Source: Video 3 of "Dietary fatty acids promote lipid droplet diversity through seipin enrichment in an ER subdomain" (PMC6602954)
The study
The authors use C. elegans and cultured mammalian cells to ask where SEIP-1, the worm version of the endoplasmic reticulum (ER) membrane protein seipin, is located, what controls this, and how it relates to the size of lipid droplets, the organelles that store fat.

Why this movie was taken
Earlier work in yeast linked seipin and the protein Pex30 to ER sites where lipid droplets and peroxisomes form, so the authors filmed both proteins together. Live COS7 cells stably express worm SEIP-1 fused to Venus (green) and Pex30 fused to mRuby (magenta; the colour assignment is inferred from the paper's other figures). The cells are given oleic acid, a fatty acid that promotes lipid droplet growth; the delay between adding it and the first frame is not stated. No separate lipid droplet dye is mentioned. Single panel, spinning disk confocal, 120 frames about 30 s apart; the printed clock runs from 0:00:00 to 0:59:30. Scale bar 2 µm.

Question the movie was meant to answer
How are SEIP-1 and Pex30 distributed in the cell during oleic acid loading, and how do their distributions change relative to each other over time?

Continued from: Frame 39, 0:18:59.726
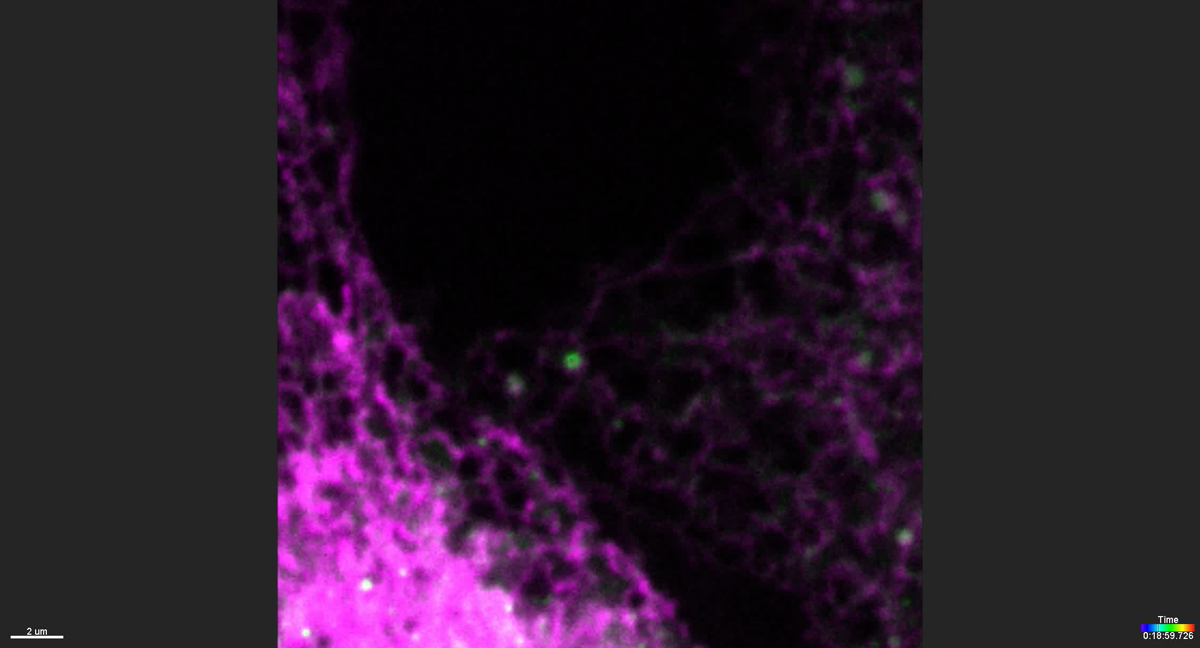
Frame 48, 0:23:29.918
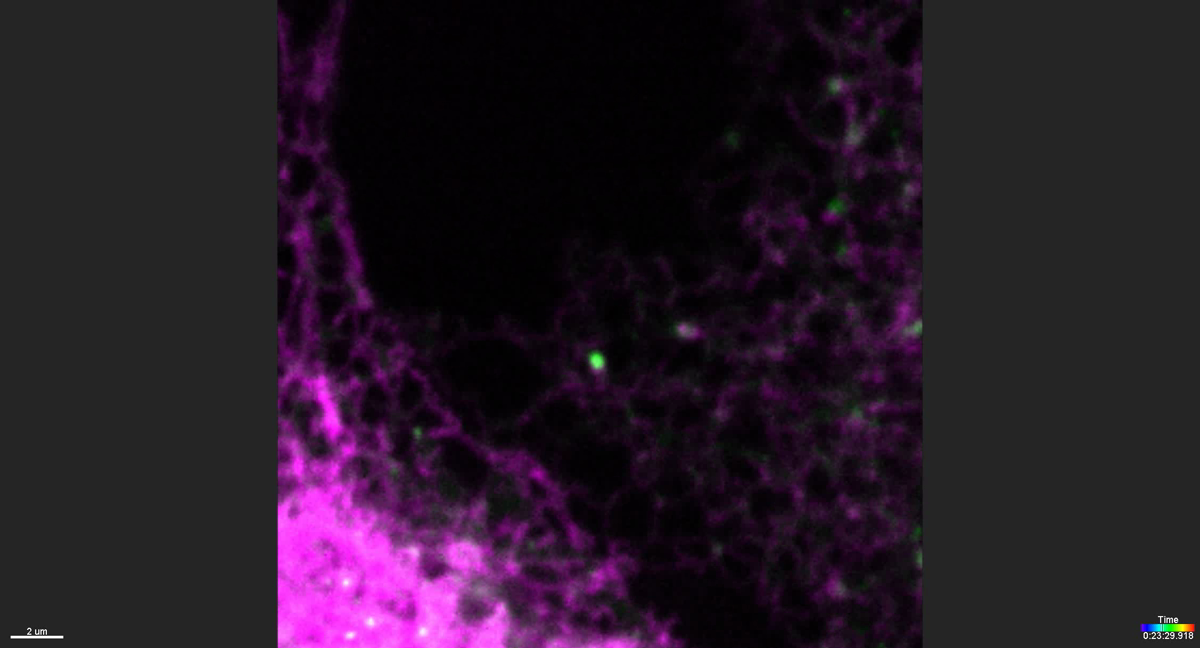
The anchored SEIP-1 site and its mobile, double-labelled companion meet, but do not appear to merge for good. About a minute in they form one bright spot with strong signal from both proteins. Thirty seconds later the labels lie side by side, and then a double-labelled spot appears about 3 µm away on the inner side of the anchored focus. It draws back to about 1.5 µm and retreats again. The simplest reading is that the companion slid past along ER tubules; fusion followed by arrival of another site remains possible because intermediate positions are missing.

The anchored site wanders only about 1 µm. It looks paler during and just after the encounter, then ends compact and strongly SEIP-1-rich, with no resolved dark centre. Contact therefore offers a simple explanation for some of its passing Pex30 signal: overlap with a neighbour rather than recruitment.

Around it, Pex30-labelled tubules rearrange into a large open polygon, and the dense ER edge draws back, yet the site persists.

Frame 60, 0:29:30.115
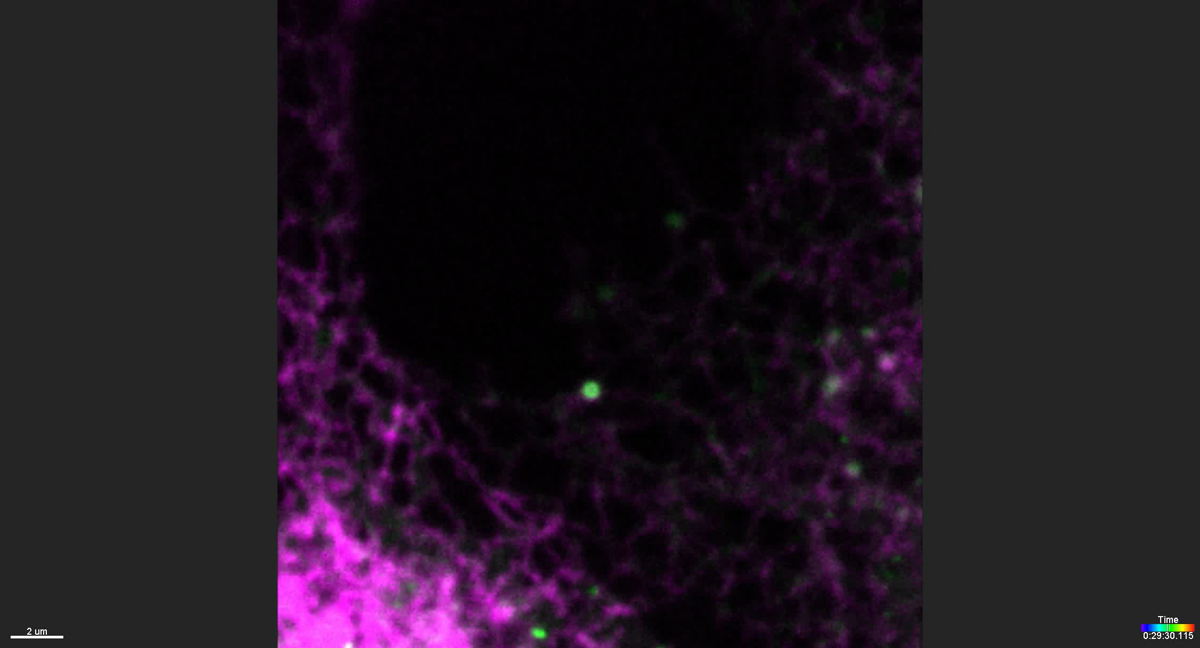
The anchored SEIP-1 site is now most convincingly a shell. Within a minute its compact focus opens into a ring about 0.65 µm across, with a dimmer centre that recurs to the end. ER rich in SEIP-1 wrapping a growing lipid droplet would look like this, but a change in focus could also open the ring, and the core remains unmarked.

Pex30 first fringes this site, and the shell then stays paler than at the start, even after the companion moves over 5 µm away and can no longer be identified. My overlap explanation therefore cannot cover all of its Pex30 signal; a little Pex30 probably shares the shell.

At the Pex30-rich margin a second bright SEIP-1 focus appears from about 26:30, with almost no matching Pex30, having assembled, arrived or entered focus. As bright as the shell, it also shows that SEIP-1 signal does not simply leak into the Pex30 image. Over the last two minutes both sites shift about 2 µm the same way, together with ER across the field, so cell or stage movement carries them while the tubules around them keep remodelling.

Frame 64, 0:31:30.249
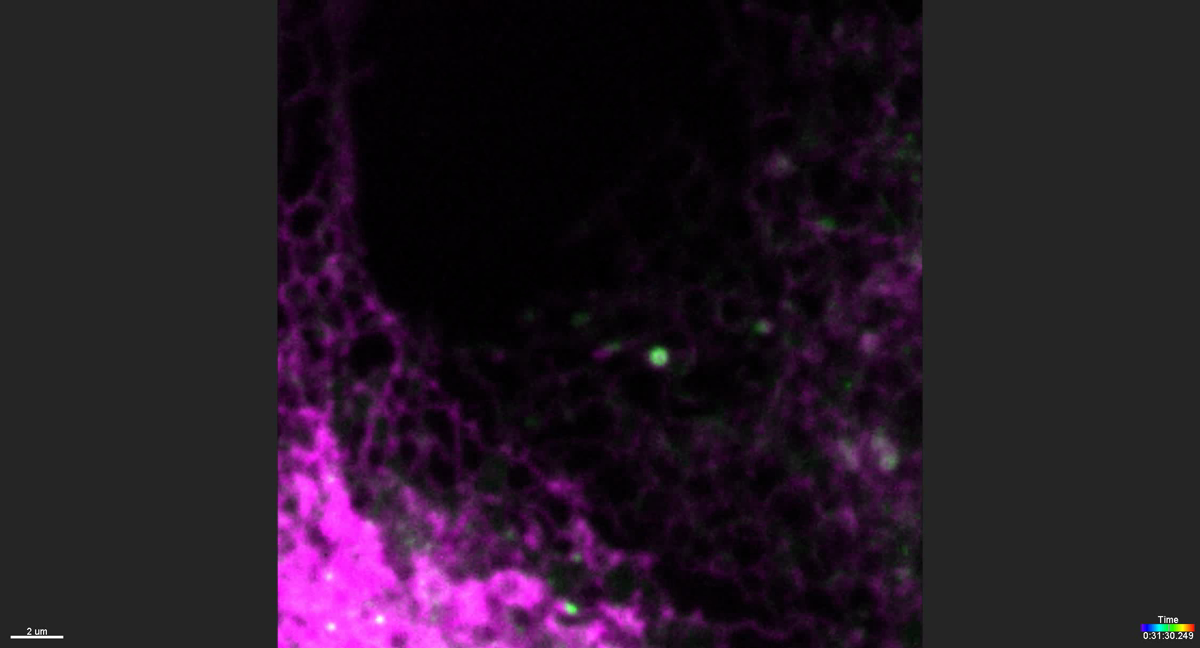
The SEIP-1 shell travels as one unit while the ER around it is rebuilt. It moves about 3 µm in steps of roughly 0.5 to 1 µm, passing from the edge of the thin mesh to a position among its tubules. ER across the field shifts about 1.6 µm along the margin over the same time, and the second SEIP-1 focus, at the Pex30-rich margin, shares that early movement but turns back at the end while the shell moves on. Shared drift, which I favoured before, therefore explains only part of this: about 2.6 µm inward is the shell's own. A small droplet carried with its ER contacts would fit.

The dim centre recurs for about 1.5 min and is less distinct at the end. The shell's label balance hardly changes: it stays mainly SEIP-1, with some Pex30 and a slight Pex30 fringe on one side.

At the end, an elongated spot lies about 2 µm away, SEIP-1 nearer the shell and Pex30 trailing. It may be the returning companion, although motion between exposures could produce the offset. Deeper in this ER, clustered rounded foci carry both proteins, while the Pex30-rich margin reshapes into open polygons.

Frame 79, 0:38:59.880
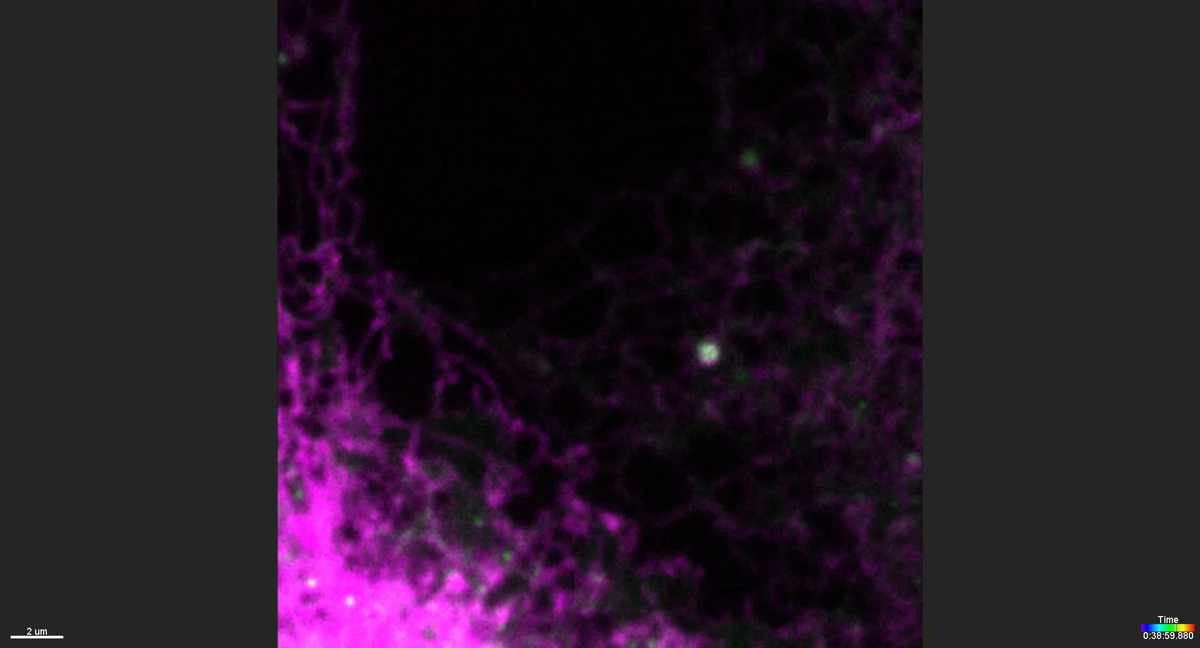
The SEIP-1 shell grows slowly over these 7.5 min. Its dim centre recurs in most frames, its outer diameter rises from about 0.67 to 0.72 µm, and its SEIP-1 signal increases, as expected if SEIP-1-rich ER wraps an enlarging lipid droplet; the core is still unmarked. Pex30 rises with it, keeping its share at roughly half to two-thirds until the last 30 s, when the shell turns pale because SEIP-1 signal dips by about a fifth and Pex30 rises slightly. No companion is resolved beside it. One frame cannot show lasting recruitment; motion between exposures or focus could tip the balance. The shell works about 2 µm inward while wandering about a micrometre or so from side to side.

Other sites are less durable. The second SEIP-1 focus, at the Pex30-rich margin, is bright early, weakens, then cannot be identified. The shared foci deeper in the ER also become inconspicuous. They may have dispersed, moved or left the focal plane.

Meanwhile, the thin mesh extends large open polygons into the clear space, and the Pex30-rich margin opens into long tubules around gaps. Pex30 follows these tubules without accompanying bright SEIP-1 foci, again consistent with its residence throughout tubular ER.

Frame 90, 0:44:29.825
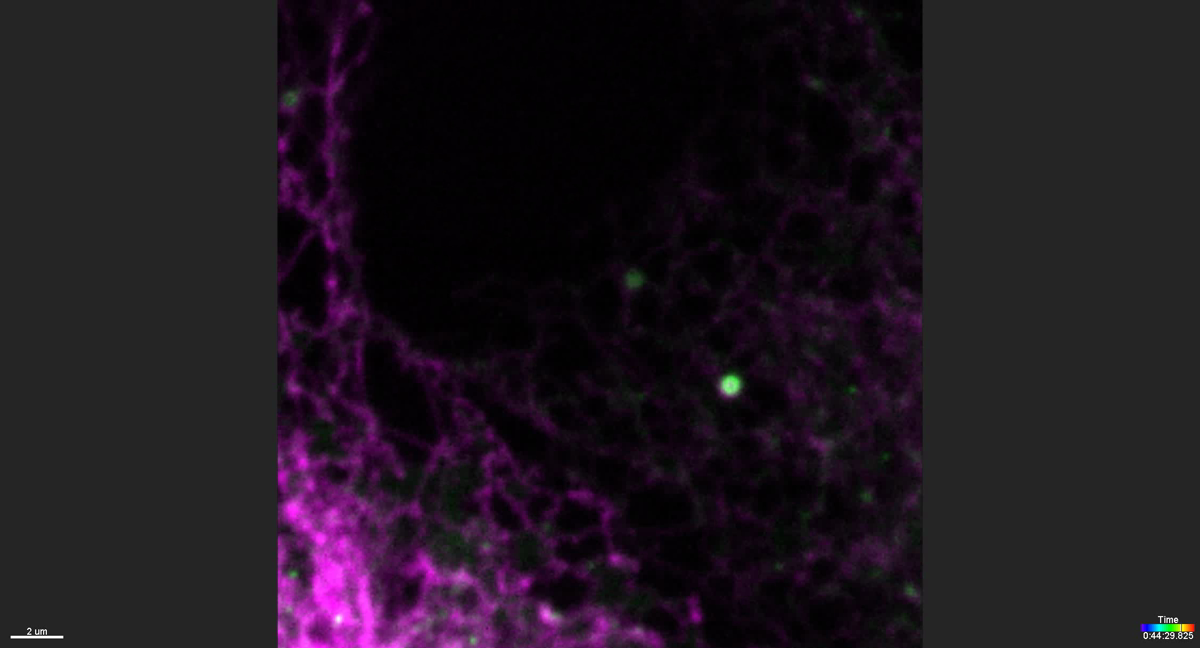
The SEIP-1 shell returns to its usual label balance: pale at the start, it is SEIP-1-rich within a minute and stays so. The latest shift toward Pex30 was therefore transient, yet the shell still keeps about as much Pex30 as before it. It also keeps enlarging slightly, to about 0.75 µm across, with a recurring dim centre and rising SEIP-1 signal. It ends roughly 1.5 µm from its start, largely with a shift shared by ER across the field.

A dimmer SEIP-1 focus at the edge of the thin mesh behaves differently, moving about 6 µm along that edge toward the Pex30-rich ER, with little Pex30. About 5 µm remains after allowing for the shared shift, so drift cannot explain this. At about 1 µm/min on average, in steps of up to nearly 2 µm, it may be carried by the spreading mesh border or by intermittent transport.

Within the Pex30-rich ER, a rounded area up to about 3 µm wide carries faint, diffuse SEIP-1 signal but little Pex30, while neighbouring gaps are dark. It might be a flat ER sheet that curvature-preferring Pex30 avoids, though autofluorescence or out-of-focus signal is possible. Tubules along the margin align into a long strand, then reopen into mesh.

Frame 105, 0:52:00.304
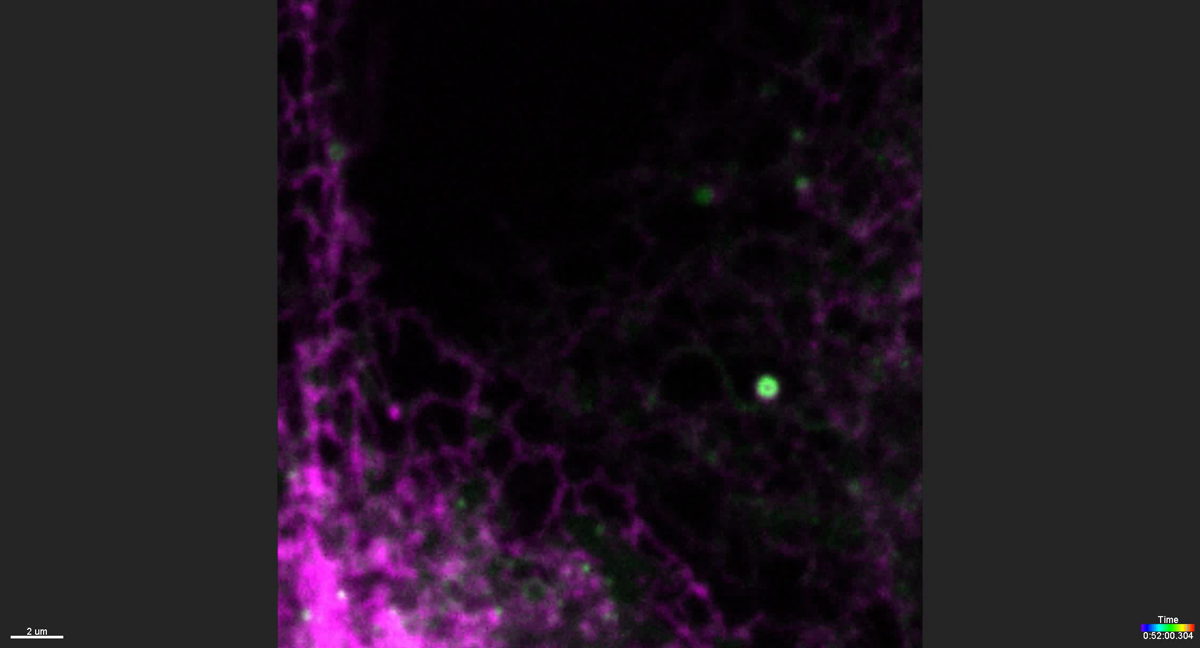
The SEIP-1 shell and its dimmer neighbour now part ways in how they move. The shell drifts nearly 2 µm toward the clear space, returns and ends about 1.4 µm from its start, SEIP-1-rich with a steady Pex30 share. Its dim centre is clear again at just under 0.8 µm outer diameter. Growth within this interval is too small to be sure of, though the shell is larger than when it first looked like a ring.

The dimmer focus first backs away from the Pex30-rich ER, by about 4 µm in one 30 s interval, then works back, and within the last minute relocates about 6 µm. If this is one structure, a spreading mesh border, which I proposed earlier, cannot explain it; intermittent transport or tubule retraction fits better. In fly cells, seipin foci run along the ER at about 1 µm/s (PMC5035145), so such jumps are within reach. It is pale at several points and SEIP-1-rich by the end, so its overlap with Pex30 is again transient.

Another SEIP-1 focus persists on the outer Pex30-rich margin and shifts about 2.6 µm along it among Pex30 tubules. Elsewhere on this margin a long strand gives way to open polygons, and one Pex30 spot lacks SEIP-1, showing that Pex30 can also concentrate alone, at least briefly.

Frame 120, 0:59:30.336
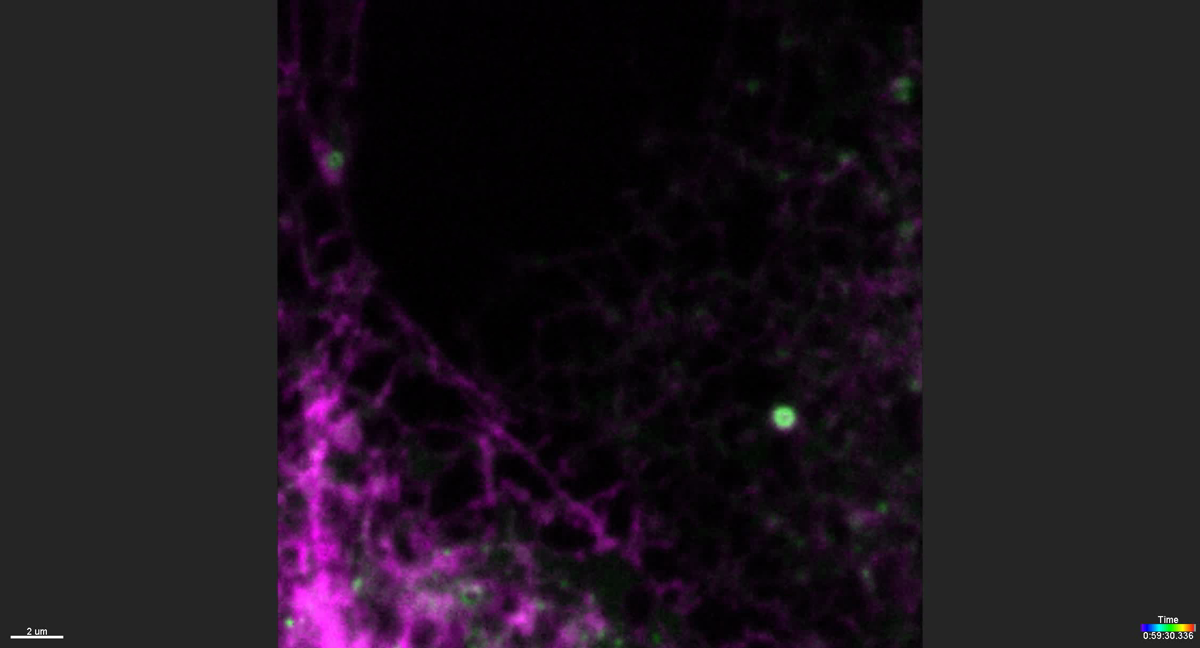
The SEIP-1 shell ends the hour as a clear ring and at its largest, about 0.83 µm across compared with 0.77 µm at the start of this interval. Slow growth of a SEIP-1-coated lipid droplet would fit, although nothing marks its core. Pex30 is present at the shell throughout in a nearly constant share, even though Pex30 in the surrounding mesh has faded to about 40% of its level at the start of the movie, probably by bleaching, so this is more than chance overlap with passing tubules. Its largest shift here, about 2.3 µm, and its smaller reversals are matched by ER across the field, so they are probably movement of the cell or stage.

The focus on the far Pex30-rich margin is also a small shell, with a dim centre in several frames. Pex30 tubules converge on it, and Pex30 fringes the outside of its SEIP-1 ring, ending in a one-sided swelling, so it is probably a second, shared site. The dimmer neighbour cannot be identified after about 55:00, and several weak SEIP-1 foci appear in the thin mesh soon after.

Pex30-labelled polygons align into long strands, partly break up, then realign without bright SEIP-1 foci. Overall, SEIP-1 holds discrete sites while Pex30 follows tubules, with a smaller, lasting share at the shell and passing overlap elsewhere.

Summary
SEIP-1 and Pex30 share one continuous ER network but organise differently within it. Throughout the hour, the tubules extend, align and reform polygons within 30 s, and Pex30 follows them; SEIP-1 gathers into puncta. At 0:00 the brightest punctum is compact, about 0.5 µm wide, beside the Pex30-rich ER. By 7:59, after an apparent 3.5 µm jump, a punctum inferred to be the same one sits in the thin mesh, where it persists while nearby tubules are rebuilt. A dim centre appears near 15:30, recurs, and is common from 29:30 on. From then to the end the outer diameter rises gradually, from about 0.65 µm through 0.72 µm (38:59) to 0.83 µm (59:30), and the SEIP-1 signal at the site reaches about two and a half times its 8 to 12 min level. So gradual a rise is hard to explain by focus alone; SEIP-1-rich ER wrapping a growing lipid droplet would fit, but the core is unmarked. Pex30 at this site rises in step with SEIP-1, with brief surges (6, 20, 24–26 and 39 min), the one at 20 min as a mobile, double-labelled companion passes. Much of the site's apparent wandering is movement shared by the whole field.

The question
The movie answers this partly. SEIP-1 is concentrated in discrete foci, while Pex30 spreads along tubules and dense ER (0:00, 4:59). They overlap at some sites, including rounded foci in the less strongly labelled ER (14:59, 16:59, 31:30), but a bright SEIP-1 focus at 27–31 min has almost no Pex30. Over time, the main shell keeps a smaller, fairly steady share of Pex30 from about 8 min on, growing as the shell grows, although Pex30 signal in the mesh falls by about 60%, probably by bleaching. I see no lasting, cell-wide convergence. Overexpression may matter: in COS7 cells, the Pex30-like domain of MCTP2 is punctate at low levels but covers all tubules at high levels (PMC6063926). Without a droplet dye or untreated cell, neither droplet identity nor an oleic acid effect is established.

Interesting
1. SEIP-1 forms a slowly enlarging shell rather than a single point (29:30, 38:59, 59:30). In other work, seipin marks ER–droplet contacts as small, mobile foci (PMC5035145), so the shell could be an ER cage around a droplet, or an overexpression effect. Another movie of this study shows similar SEIP-1 rings, but also solid SEIP-1-rich bodies. I am confident of the ring and its growth, unsure of its contents. Test with a droplet dye, endogenously tagged seipin and correlative electron microscopy.

2. Pex30 at this shell has a steady part and brief surges. The steady part may belong to the ER around the droplet; the surges may be neighbours or passing tubules, although sequential exposures and focus can mimic them. Confidence is moderate; the SEIP-1-only focus argues against signal leaking between channels. Test with simultaneous two-colour volume imaging and photobleaching recovery.

3. A smaller SEIP-1 ring at the far margin, followed for more than ten minutes, has Pex30 tubules converging on it and Pex30 fringing it on the outside (55:30–59:30). Adjacent domains might divide roles in droplet or peroxisome formation. Confidence is low to moderate, from one site. Test with droplet and peroxisome markers, with and without oleic acid, and by depleting Pex30-like mammalian proteins.

